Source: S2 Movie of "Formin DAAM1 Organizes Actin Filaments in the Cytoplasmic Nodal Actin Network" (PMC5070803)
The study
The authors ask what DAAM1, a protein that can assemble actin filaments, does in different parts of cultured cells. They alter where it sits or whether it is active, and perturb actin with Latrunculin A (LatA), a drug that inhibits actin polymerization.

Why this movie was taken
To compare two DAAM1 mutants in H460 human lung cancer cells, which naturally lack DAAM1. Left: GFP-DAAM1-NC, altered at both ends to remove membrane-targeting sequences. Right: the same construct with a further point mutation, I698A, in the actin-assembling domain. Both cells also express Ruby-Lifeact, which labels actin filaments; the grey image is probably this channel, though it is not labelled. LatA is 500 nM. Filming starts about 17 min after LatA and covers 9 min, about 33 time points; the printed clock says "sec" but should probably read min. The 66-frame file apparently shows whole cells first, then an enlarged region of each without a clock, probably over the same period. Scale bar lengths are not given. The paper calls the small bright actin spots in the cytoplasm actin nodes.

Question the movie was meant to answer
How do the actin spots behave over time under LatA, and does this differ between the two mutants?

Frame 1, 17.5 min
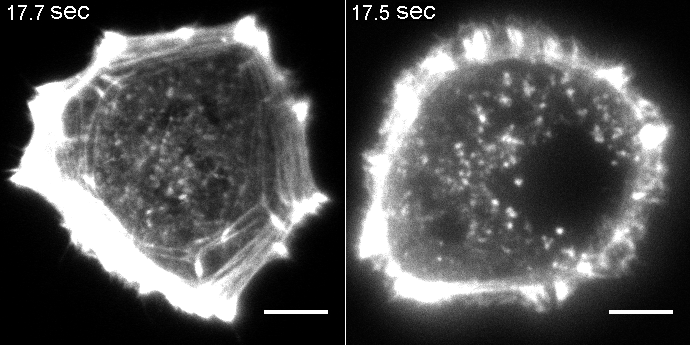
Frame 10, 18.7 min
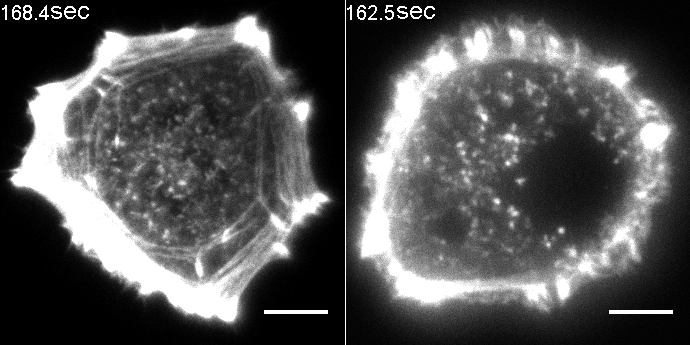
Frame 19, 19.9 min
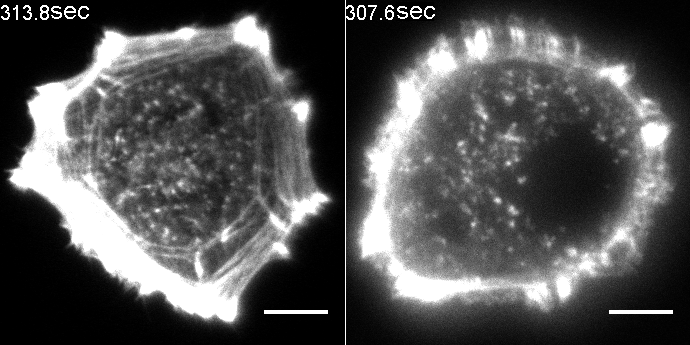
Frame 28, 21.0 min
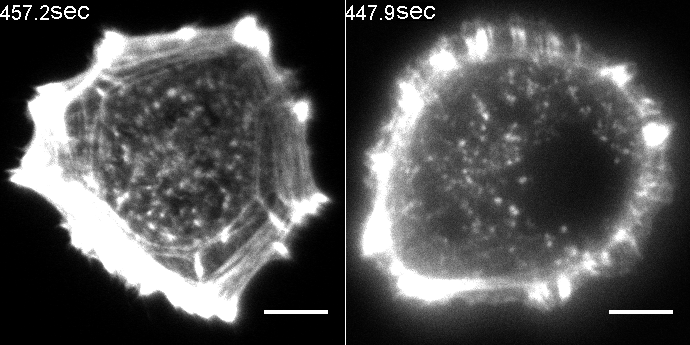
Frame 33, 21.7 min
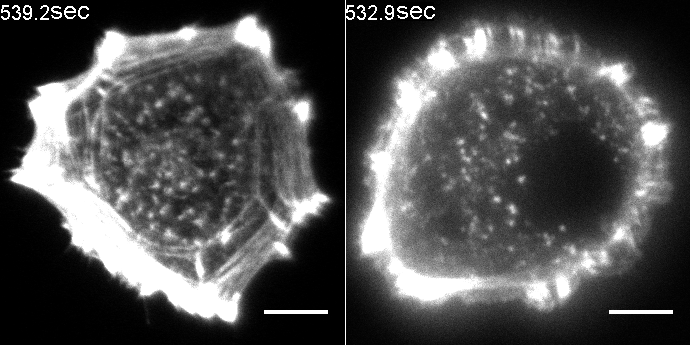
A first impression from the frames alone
Under LatA, the node map is rewritten within minutes in the DAAM1-NC cell but stays in place in the I698A cell. In the frames, DAAM1-NC nodes change neighbours, elongate, merge and split between samples. Most bright I698A nodes, including the beaded chain and the nodes beside the dark area, can be followed from start to end. The earlier notes measured pattern self-correlation over about 2.4 min of 0.52-0.57 against 0.84-0.88. FH2 dimers normally nucleate and elongate filaments, and I698A should cripple this, so filament assembly may move or remodel nodes while not being needed for them to persist. That is inference: there is one cell per mutant, and myosin or network flow could also move nodes.

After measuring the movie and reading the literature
Active formin keeps actin spots moving under latrunculin
In one drug-treated lung cancer cell with active DAAM1 the actin spots rearrange within minutes, while in one cell with an assembly-dead version most bright spots stay in place, which is what the source paper already reports and plots for these same two cells.

The claim rests on one cell per mutant, and the tests that would establish cause (more cells, matched GFP level and focal height, untransfected cells, myosin inhibition) cannot be run from these files.

Under low latrunculin the remaining cytoplasmic actin gathers into small bright nodes. The first reader saw that nodes change places within minutes in the DAAM1-NC cell but stay in the I698A cell. This is correct for these two cells.

The I698A panel repeats seven of its 33 time points, which would make it look calmer. With repeats removed, clock times used and the rim registered, the difference remains. At about 2.5 minutes the pattern correlates with itself at 0.52 in NC and 0.86 in I698A; at 7-9 minutes, 0.39 and 0.76. Unrelated patterns give about zero, and static patterns with noise about 0.9. All three I698A subregions are steadier than both NC subregions. Of the 30 brightest starting nodes, 20 are followed to the end in I698A and 8 in NC.

Several measurements narrow the claim. A looser linking distance follows 57% of bright NC nodes, with a higher chance level. Strict tracking of all detected I698A nodes carries only 38% to the end. The NC pattern never falls to chance, so it is reshuffled rather than wholly rewritten. Merging and splitting could not be established. Fibres and bars outside the node field also shift more in the NC cell than the rim does in the I698A cell, so part of the contrast may be a whole-cell difference. However, small local shifts restore most of the fibre pattern but little of the node pattern: fibres slide, nodes rearrange.

That DAAM1 filament assembly drives this is likely (about 65%) but inferred. The two optical sections differ, expression is unseen, and myosin may supply the force. The paper's statement that untransfected H460 nodes are mostly static supports the reading, without displayed data. Neither other movie contains these cells or the mutant; nodes in one wild-type DAAM1 HeLa cell also lose their places, under unmatched conditions.

The paper reports the finding directly: its text contrasts 'active moving' with 'static' nodes, and Fig 3D shows these two cells with a colour-coded time projection and tracks. Fig 2 and S1-S3 Figs add no I698A data. An earlier study, as the paper summarises it, found that DAAM1 knock-down leaves nodes present but less mobile. This is a real effect and the movie's intended message, so it scores low for novelty.

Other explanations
1) Myosin II pulls nodes along filaments that DAAM1 supplies (about 50% as proximate force; compatible with the best explanation). For: nodes are described as linked by myosin II filaments; different cortical actin clusters are immobilised by blebbistatin. Untested here.
2) Focal height, compartment or geometry as the main cause (about 20%). For: visibly different sections. Against: all 3 I698A subregions are stable.
3) Cell-to-cell difference in shape change, expression or LatA response (about 25%; may overlap 2). For: NC fibres and bars also move more. Against: fibre change is largely sliding, node change is not. Cannot be excluded with one cell each.
4) Drift, noise, bleaching or repeated frames (<3%). Repeats removed; node contrast falls about 28% in I698A and rises about 29% in NC, which works against the contrast.
5) Bulk flow carrying an intact node pattern (about 5%). Against: small recovery by local shift (0.515 to 0.599 at 145 s, unrelated patches 0.335). Slow sliding of up to about 4 px in 8 min may still add to node displacement.

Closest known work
PMC5070803 (source, opened): same movie, comparison and conclusion; it uses tracks and a colour projection, I add pattern correlation, chance levels and the repeated-frame check. Reference 8 of the source, Luo et al. (not found in searches 9, 12, 23; not opened): as summarised in a check, DAAM1 inhibition or knock-down leaves nodes present but less dynamic, with fewer fusions and fissions in low LatA. PMC5708734 (opened): cortical actin clusters that elongate, merge, split and move in a myosin-II-dependent way; a different structure. Nothing of biological substance is left as new.

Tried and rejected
Repeated frames as the source of I698A stability: removed, contrast stays. Drift, noise, bleaching, region choice: do not explain it. Bulk flow of nodes: little recovery by shift. Slowing of NC nodes: adjacent correlation rises 0.85 to 0.90, but step size barely changes (0.285 to 0.280; 0.279 to 0.266 px for brighter nodes); dropped. A dense optical-flow script gave no output and was replaced by patch shifts.

